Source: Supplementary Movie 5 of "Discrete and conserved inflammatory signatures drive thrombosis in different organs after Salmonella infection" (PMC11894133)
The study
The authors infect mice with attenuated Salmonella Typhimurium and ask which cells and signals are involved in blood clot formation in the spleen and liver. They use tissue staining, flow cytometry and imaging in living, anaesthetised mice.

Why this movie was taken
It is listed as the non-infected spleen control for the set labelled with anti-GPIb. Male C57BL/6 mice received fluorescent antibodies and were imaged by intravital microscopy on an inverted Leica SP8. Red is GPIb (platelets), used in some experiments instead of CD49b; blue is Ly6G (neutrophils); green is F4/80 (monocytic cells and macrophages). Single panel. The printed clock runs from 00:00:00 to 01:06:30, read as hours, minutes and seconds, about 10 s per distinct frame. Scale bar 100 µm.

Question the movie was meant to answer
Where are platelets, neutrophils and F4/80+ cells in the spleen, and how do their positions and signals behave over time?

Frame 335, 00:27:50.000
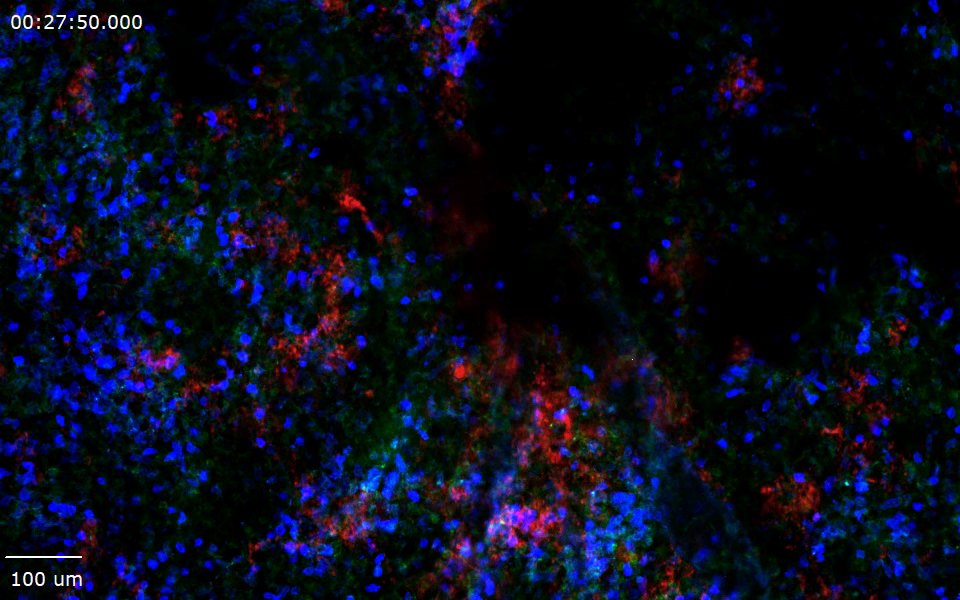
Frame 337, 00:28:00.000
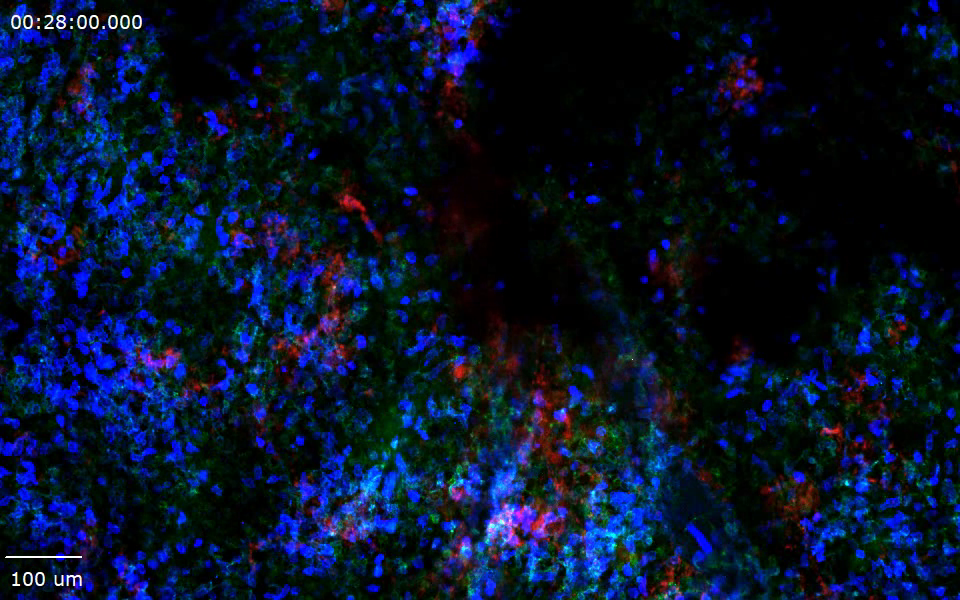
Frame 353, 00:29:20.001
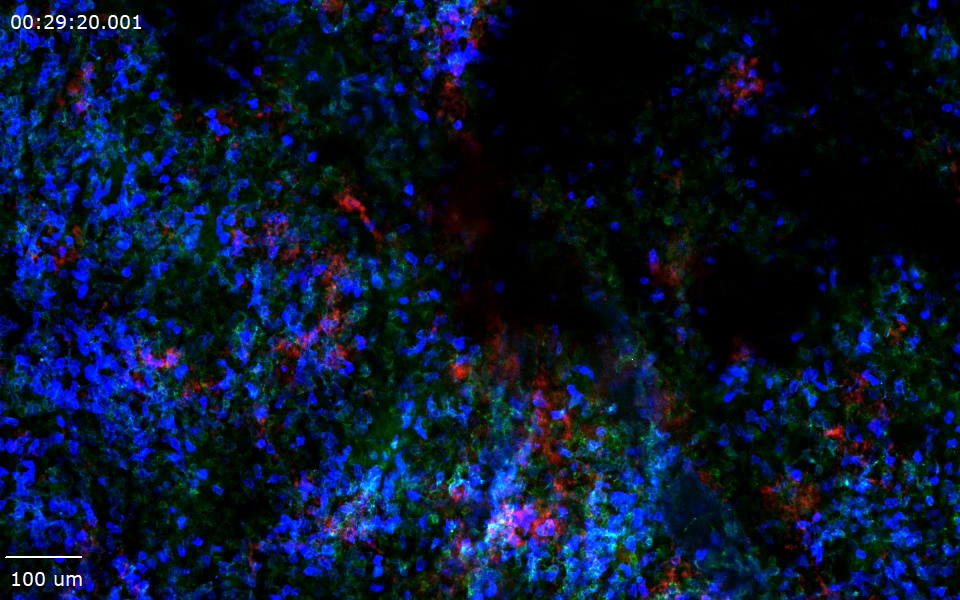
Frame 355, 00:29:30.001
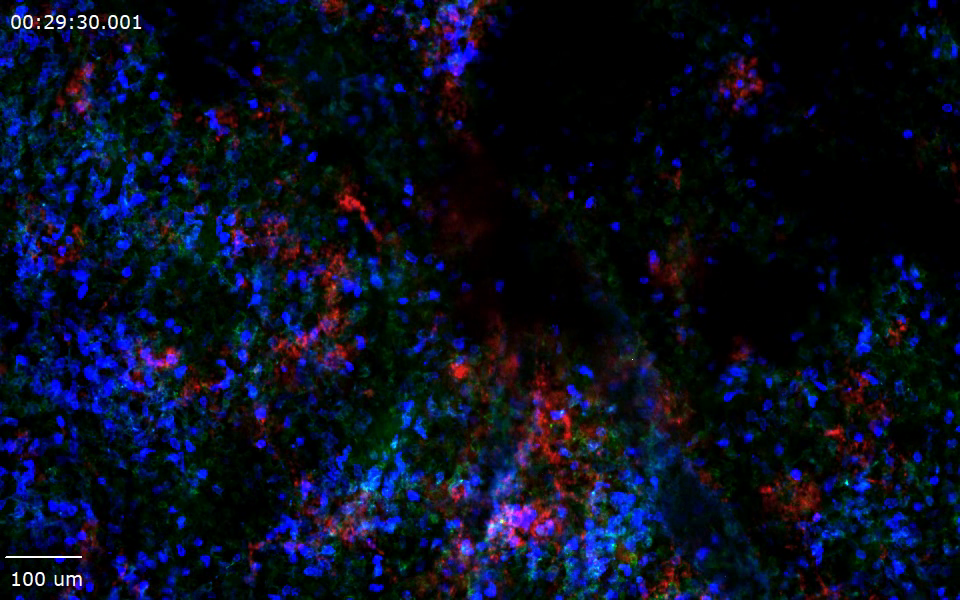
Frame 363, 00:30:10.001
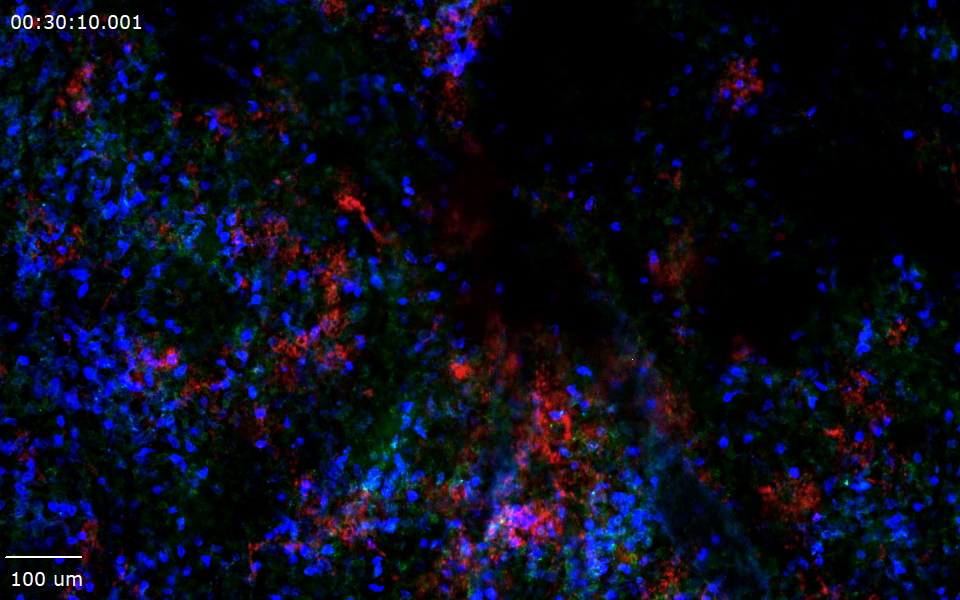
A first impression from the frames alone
A compact GPIb+ body widens steadily into a granular aggregate. Seen: it is distinct at two depths, and the notes put it at about 15–20 µm at 27:50, nearly 30 µm at 38:30, 40 µm at 59:30 and 50 µm at the end, with a rounded outline turning irregular and a Ly6G+ body at its edge late. It keeps growing during the general plateau. Inference: the best candidate in the field for local platelet accretion. A megakaryocyte with platelets collecting on it, or one shedding platelets locally, is an alternative.

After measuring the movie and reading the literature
A platelet clump grows in an uninfected spleen
In the spleen of one mouse listed as uninfected, a spot of platelet label present from the first frame widened from about 9 to about 47 micrometres in 66 minutes, more than the general brightening of the picture can explain, but whether platelets really piled up there cannot be settled from a single imaged plane.

Not tested first: there is no z-stack, no flow, fibrin or nuclear label, and individual platelet arrivals are not resolved. What follows concerns one body in one mouse listed as uninfected.

The spleen normally stores platelets, so GPIb label in red pulp is expected. The question is whether one compact spot truly enlarges. In the images it does, and earlier than the reader thought: about 9 µm at frame 1, 15.6 µm at 201, 26.7 µm at 481, 47 µm at the end, with a smooth outline turning granular.

Ordinary causes were tested. Red rises across the field more than fourfold. Applying that gain, with clipping, to an earlier image predicts 27 µm above a fixed level; 50 µm is seen. The radius exceeds what any gain up to 4 gives, and the internal pattern changes. The body has the largest late local gain in the field and keeps rising when the field slows.

Some measurements go the other way. The ring of tissue around the body brightens by the same fold as the body (2.7 against 2.6), so the rise is regional as well as local. The core is clipped, so half-maximum widths are inflated late. In the largest sudden depth step the half-maximum width does not change, but the fixed-level diameter collapses. A depth trend calibrated on three steps explains 1.2-1.4-fold of a late 2.2-fold rise; slow drift is reduced as a cause, not excluded.

The best reading is platelets gathering on a pre-existing seed, about 60%. A megakaryocyte is less likely because the bright spot begins small and widens continuously, though an unlabelled one may lie beneath. Neutrophils overlap only late. 'Thrombus' is not supported, and the cause is untested.

It is not a general property of the field: of 16 sites picked early, 9 enlarge but only 2 beyond the field gain. In Movie 6, infected and GPIb-labelled, 3 of 16 do, including one widening from 39 to 54 µm, though its local-gain control is ambiguous. With one movie per condition, no infection effect can be claimed either way. The CD49b movies are too short.

The source paper plots zero thrombus area at 0 h, describes 5-10 minute videos and does not report this growth in what was read. The nearest opened work shows splenic platelet trapping after integrin activation or antibody, with control platelets in small groups. What is left as new is one hour-long case in a control: a caution, not a mechanism.

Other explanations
1) Changing section through a larger aggregate (slow z drift). FOR: green and blue fall while red rises, the sign seen in the depth steps; the steps change fixed-level size strongly. AGAINST: half-maximum width unchanged in the largest step, calibrated trend too small; the calibration rests on 3 steps. About 15%.
2) Label loading or local gain on a fixed structure. FOR: field red rises over fourfold; local ring and body rise by the same fold; core clips. AGAINST: no gain up to 4 reproduces the observed radius, and the pattern changes. About 12%.
3) Megakaryocyte, coated with or shedding platelets. FOR: normal in mouse spleen (established knowledge). AGAINST: bright spot about 9 µm at the start, continuous widening, no proplatelet-like process seen. An unlabelled one beneath cannot be excluded. About 10%.
4) Neutrophil-nucleated aggregate. AGAINST: Ly6G+ bodies overlap only late. About 3%.

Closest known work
Nearest: PMC9089782 (opened), two-photon spleen imaging. Same: platelets lodge in red pulp; anti-platelet antibody can cause trapping or clumping (anti-integrin at the marginal zone/red pulp border; anti-GPIbα mainly in liver, some in spleen). Differs: control platelets single or in small groups, with transient contacts. Left as new: an hour-long widening of one GPIb+ aggregate in a mouse listed as uninfected.
PMC3176312 (passages): aggregates expand and slough after LPS in CD49b imaging; untreated liver makes few; notes anti-GPIbβ blocks VWF binding.
PMC6927931 (passages): large splenic platelet aggregates in LPS-treated rats, fixed tissue.
PMC4518313 (search abstract only): anti-GPIbα activates and clears platelets.

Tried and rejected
Lateral drift and repeated kept frames: none of note. Field gain plus clipping: insufficient for this body. Local gain: explains its fold brightness, not its radius. Depth steps: half-maximum width unchanged, fixed-level diameter not. Green-pattern matching of step planes to early frames: uninformative, correlation falls with time.
My first version said other sites grow too. Narrowed: by size, 12 of 16 sites picked on the final image and 9 of 16 picked early grew >20%, but only 5 of 16 and 2 of 16 exceed field gain; x=567,y=430 and x=165,y=361, which I had named, do not. In Movie 6 the counts are 11 of 16 picked late and 3 of 16 picked early, both for growth and beyond field gain; picking late favours growers, and that field drifts tens of pixels. An earlier Movie 6 run failed on memory.

